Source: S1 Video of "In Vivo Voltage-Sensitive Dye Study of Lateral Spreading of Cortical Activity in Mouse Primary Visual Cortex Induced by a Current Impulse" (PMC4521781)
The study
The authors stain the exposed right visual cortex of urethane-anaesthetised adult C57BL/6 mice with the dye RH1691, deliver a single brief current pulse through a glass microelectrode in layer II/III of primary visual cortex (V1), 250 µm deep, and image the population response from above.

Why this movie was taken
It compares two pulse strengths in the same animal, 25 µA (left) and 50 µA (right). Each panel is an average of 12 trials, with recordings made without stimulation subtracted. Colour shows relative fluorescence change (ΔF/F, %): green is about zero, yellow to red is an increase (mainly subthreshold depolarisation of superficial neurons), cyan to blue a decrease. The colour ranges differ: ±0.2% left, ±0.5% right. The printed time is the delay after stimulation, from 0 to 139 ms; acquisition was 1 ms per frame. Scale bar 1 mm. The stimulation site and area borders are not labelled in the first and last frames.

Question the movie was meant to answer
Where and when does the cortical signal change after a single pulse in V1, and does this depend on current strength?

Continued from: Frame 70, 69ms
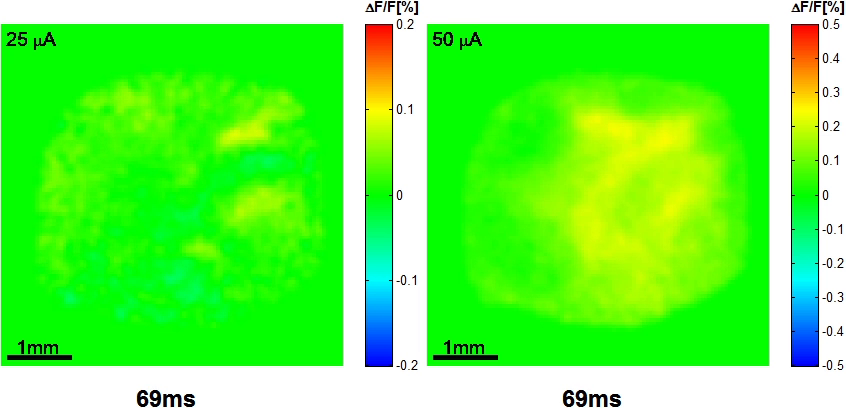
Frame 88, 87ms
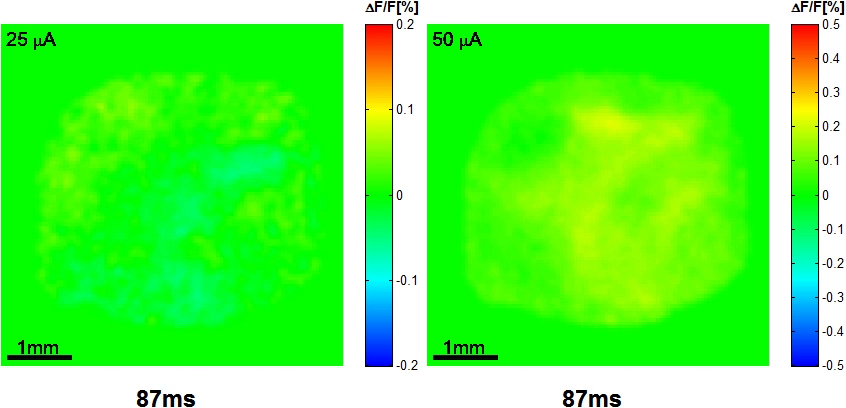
With 25 µA, excitation has nearly run out, and cortex around the stimulated site now lies slightly below its starting level. Between the core and second focus the dip widens and reaches about −0.045% by 81 ms, then holds, while both foci fade to about 0.02%. That is roughly 0.02% below the level when the pulse was given, so a real evoked decrease is plausible but small. GABAergic currents or loss of ongoing excitatory drive could cause it; the dye cannot separate them. The decrease also spreads along the core's flank, past the dying faint target, to join the distant negative patch, which has changed more (about −0.05%) than tissue next to the electrode. That argues for drift or a change in spontaneous state as part of the explanation.

With 50 µA, depolarisation declines slowly without reversing. One end of the fused band persists near 0.2%, and most other excited cortex falls to about 0.13-0.17%. The trough on the core's flank drops faster, to about 0.09%, some 0.05% below its surround, so local restraint there is still strengthening relative to the rest. In a companion 50 µA recording, V1 goes below baseline near the onset site at about 75-80 ms and the rest of the field soon after, so strong drive does not in general prevent a late decrease; here residual excitation or a raised baseline may hide one.

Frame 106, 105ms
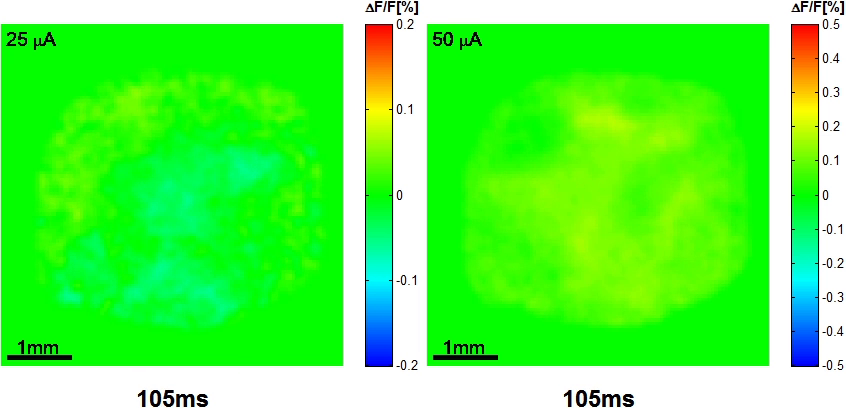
With 25 µA, a shallow decrease now covers much of the cortex and no focal excitation remains. The negative territory nearly doubles since 87 ms, filling in across the core's flank and joining more fully with the distant patch, but it hardly deepens: it averages about −0.03%, with the deepest parts near −0.05%, while the core sinks to near zero. Such breadth without new depth would suit withdrawal of ongoing excitatory drive, or slow inhibition, over a large recurrent network. Slow drift fits about as well, because cortex next to the stimulated site lies only about 0.02% below its level at 0 ms while the distant patch has changed about threefold more.

With 50 µA, residual depolarisation fades slowly, the lingering end of the band to about 0.17% and most other excited cortex to about 0.1-0.13%. The trough continues its steady loss, to about 0.06%, and extends towards the gap between core and band, near the 25 µA dip. In the companion recording with gabazine, the same kind of V1 territory stays strongly depolarised at this latency, so persistent GABA-A inhibition probably shapes the trough, though no net decrease appears.

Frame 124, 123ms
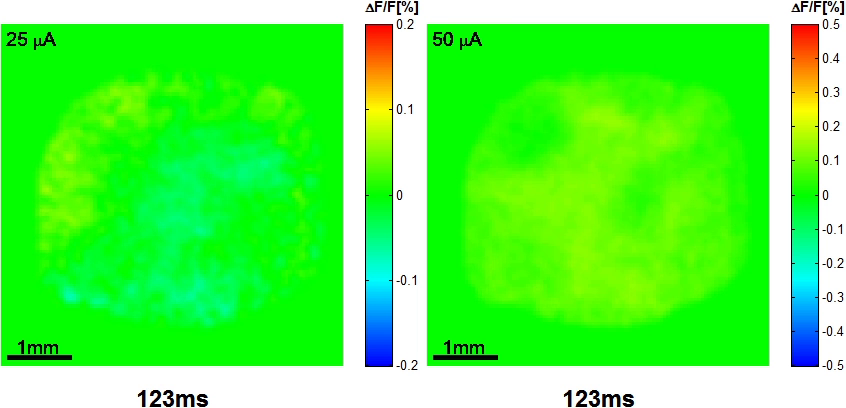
Both networks are now changing slowly, and local recovery still depends on how hard the cortex was driven. With 50 µA, most previously excited cortex holds near 0.1%, and the lingering end of the band eases from about 0.17% to 0.14%. The trough sinks further, from about 0.06% to 0.04%, and its darkest part becomes more compact. Its loss against a nearly steady surround points to a local cause, probably stronger GABAergic inhibition with possible synaptic depression, but it still does not cross baseline.

With 25 µA, the net-negative state persists at about −0.03 to −0.045% without deepening, and its outline softens as it extends slightly outward. This plateau is compatible with slow inhibition or a lasting loss of ongoing excitatory drive. Yet the far cortex on one side becomes more coherently positive, rising by about half to 0.03-0.045%. Its late gain, with no nearby focus, suggests spontaneous activity or spatially uneven drift, either of which could also feed the broad negative territory.

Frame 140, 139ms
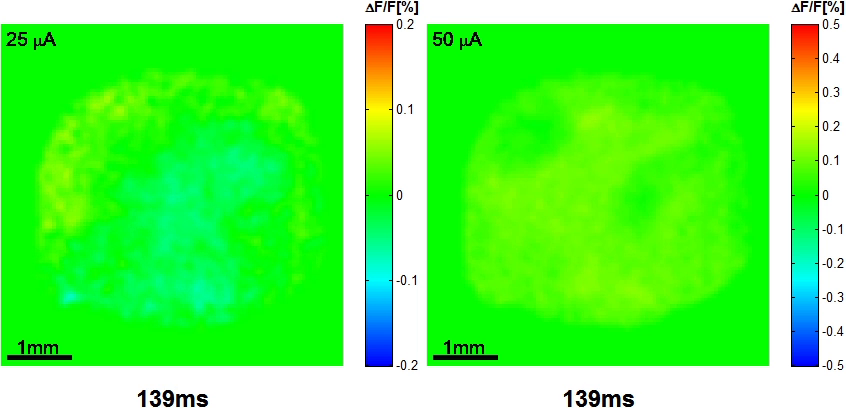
Neither network has returned to zero by the end of the recording, and both now change only slightly. With 50 µA, the lingering end of the band eases to about 0.12-0.13%, leaving a nearly even level of about 0.08-0.1% across most of the cortex. Such uniformity suits weak residual excitation, but also a baseline offset. The trough sinks to about 0.02%, some 0.07% below its surround. Staying above zero is therefore weak evidence against inhibition: local net inhibition could be hidden on a raised baseline, though synaptic depression remains possible.

With 25 µA, the net-negative territory still averages about −0.03%, with its deepest parts near −0.05%, and becomes larger and more continuous around the former core, while the far margin stays weakly positive. The former core has only returned to its level at 0 ms, and tissue beside it lies about 0.02% below, so most of this negativity need not be evoked; GABAergic inhibition, loss of ongoing drive and drift all remain open.

Overall, the stronger pulse scaled the core response about 2.3- to 2.5-fold, recruited the weaker remote targets far more than proportionally, filled the tissue between them and prolonged depolarisation. The weaker pulse left discrete foci that faded into a broad, shallow decrease of uncertain cause.

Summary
Layer II/III neurons in V1 excite local and distant partners through axons and synapses, while GABAergic interneurons restrain them. The pulse evoked depolarisation at one compact site by 2 ms at both strengths, probably from directly triggered spikes followed by EPSPs. A second focus, about 1 mm away across less depolarised cortex, emerged at 7-10 ms. Two weaker remote patches appeared by 13 ms with 50 µA and by about 19 ms with 25 µA. This fits V1 axons ending in discrete fields, probably in higher visual areas; in other mice such pulses evoked direct responses in several of them (PMC4751260).

With 50 µA, the onset site peaked at about 9-11 ms and declined from 12 ms, while the core's flank facing the targets kept rising to about 25 ms and the targets peaked at about 20-27 ms. The foci merged by about 37 ms into a plateau that faded slowly, hollowed by a trough on the core's flank. With 25 µA, the core shrank from about 13-16 ms, and the foci stayed separate and faded by about 87 ms into a broad, shallow negative state.

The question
The movie answers this well for depolarisation. It starts at one site, then appears in separate targets about 1 mm away (13 ms), and outlasts the onset site's peak there (28 ms). Current strength clearly matters in this animal: 50 µA gave an unclipped core signal about 2.3-2.5 times larger, recruited the weaker targets far more strongly, filled the gaps and prolonged depolarisation (28 and 51 ms). Onset did not differ measurably.

Decreases are less certain. The 25 µA decrease (139 ms) reaches about −0.05%, but tissue near the core was already at −0.025% at 0 ms and ends only about 0.02% lower. With 50 µA no net decrease appears, although a companion 50 µA recording goes below baseline from about 80 ms. Unlabelled borders leave the target areas unidentified, and the panels show no variability between trials or animals.

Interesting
1. Recruitment of the weaker targets is nonlinear. At 28 ms the core and second focus differed about 2.3- to 2.4-fold between currents, but the weaker targets about sixfold. Extra projection axons or recurrent amplification could explain this. I am moderately confident; faint 25 µA signals limit the ratios. Test finer current steps, with spike recordings in the targets and silencing of their local activity.

2. The stimulated site is curbed within about 12 ms, while its targets still rise. In a companion recording, gabazine leaves the first rise but lets V1 near the site keep depolarising from about 11-13 ms, which points to fast GABA-A inhibition. I am confident of the timing, and fairly confident of the cause, since the drug was not tested at these two currents here. Compare 25 and 50 µA with gabazine in one animal, with an unclipped display.

3. With 50 µA, a trough forms about 0.7 mm from the onset site by 51 ms and deepens against its surround to 139 ms, inside an arc of targets. The gabazine-sensitive zone in the companion recording lies similarly close to its site, so the trough is probably inhibited V1 ringed by higher areas. Confidence is moderate, since synaptic depression is not excluded. Map retinotopy in the same animal, record intracellularly in the trough, and block GABA-A and GABA-B receptors separately.

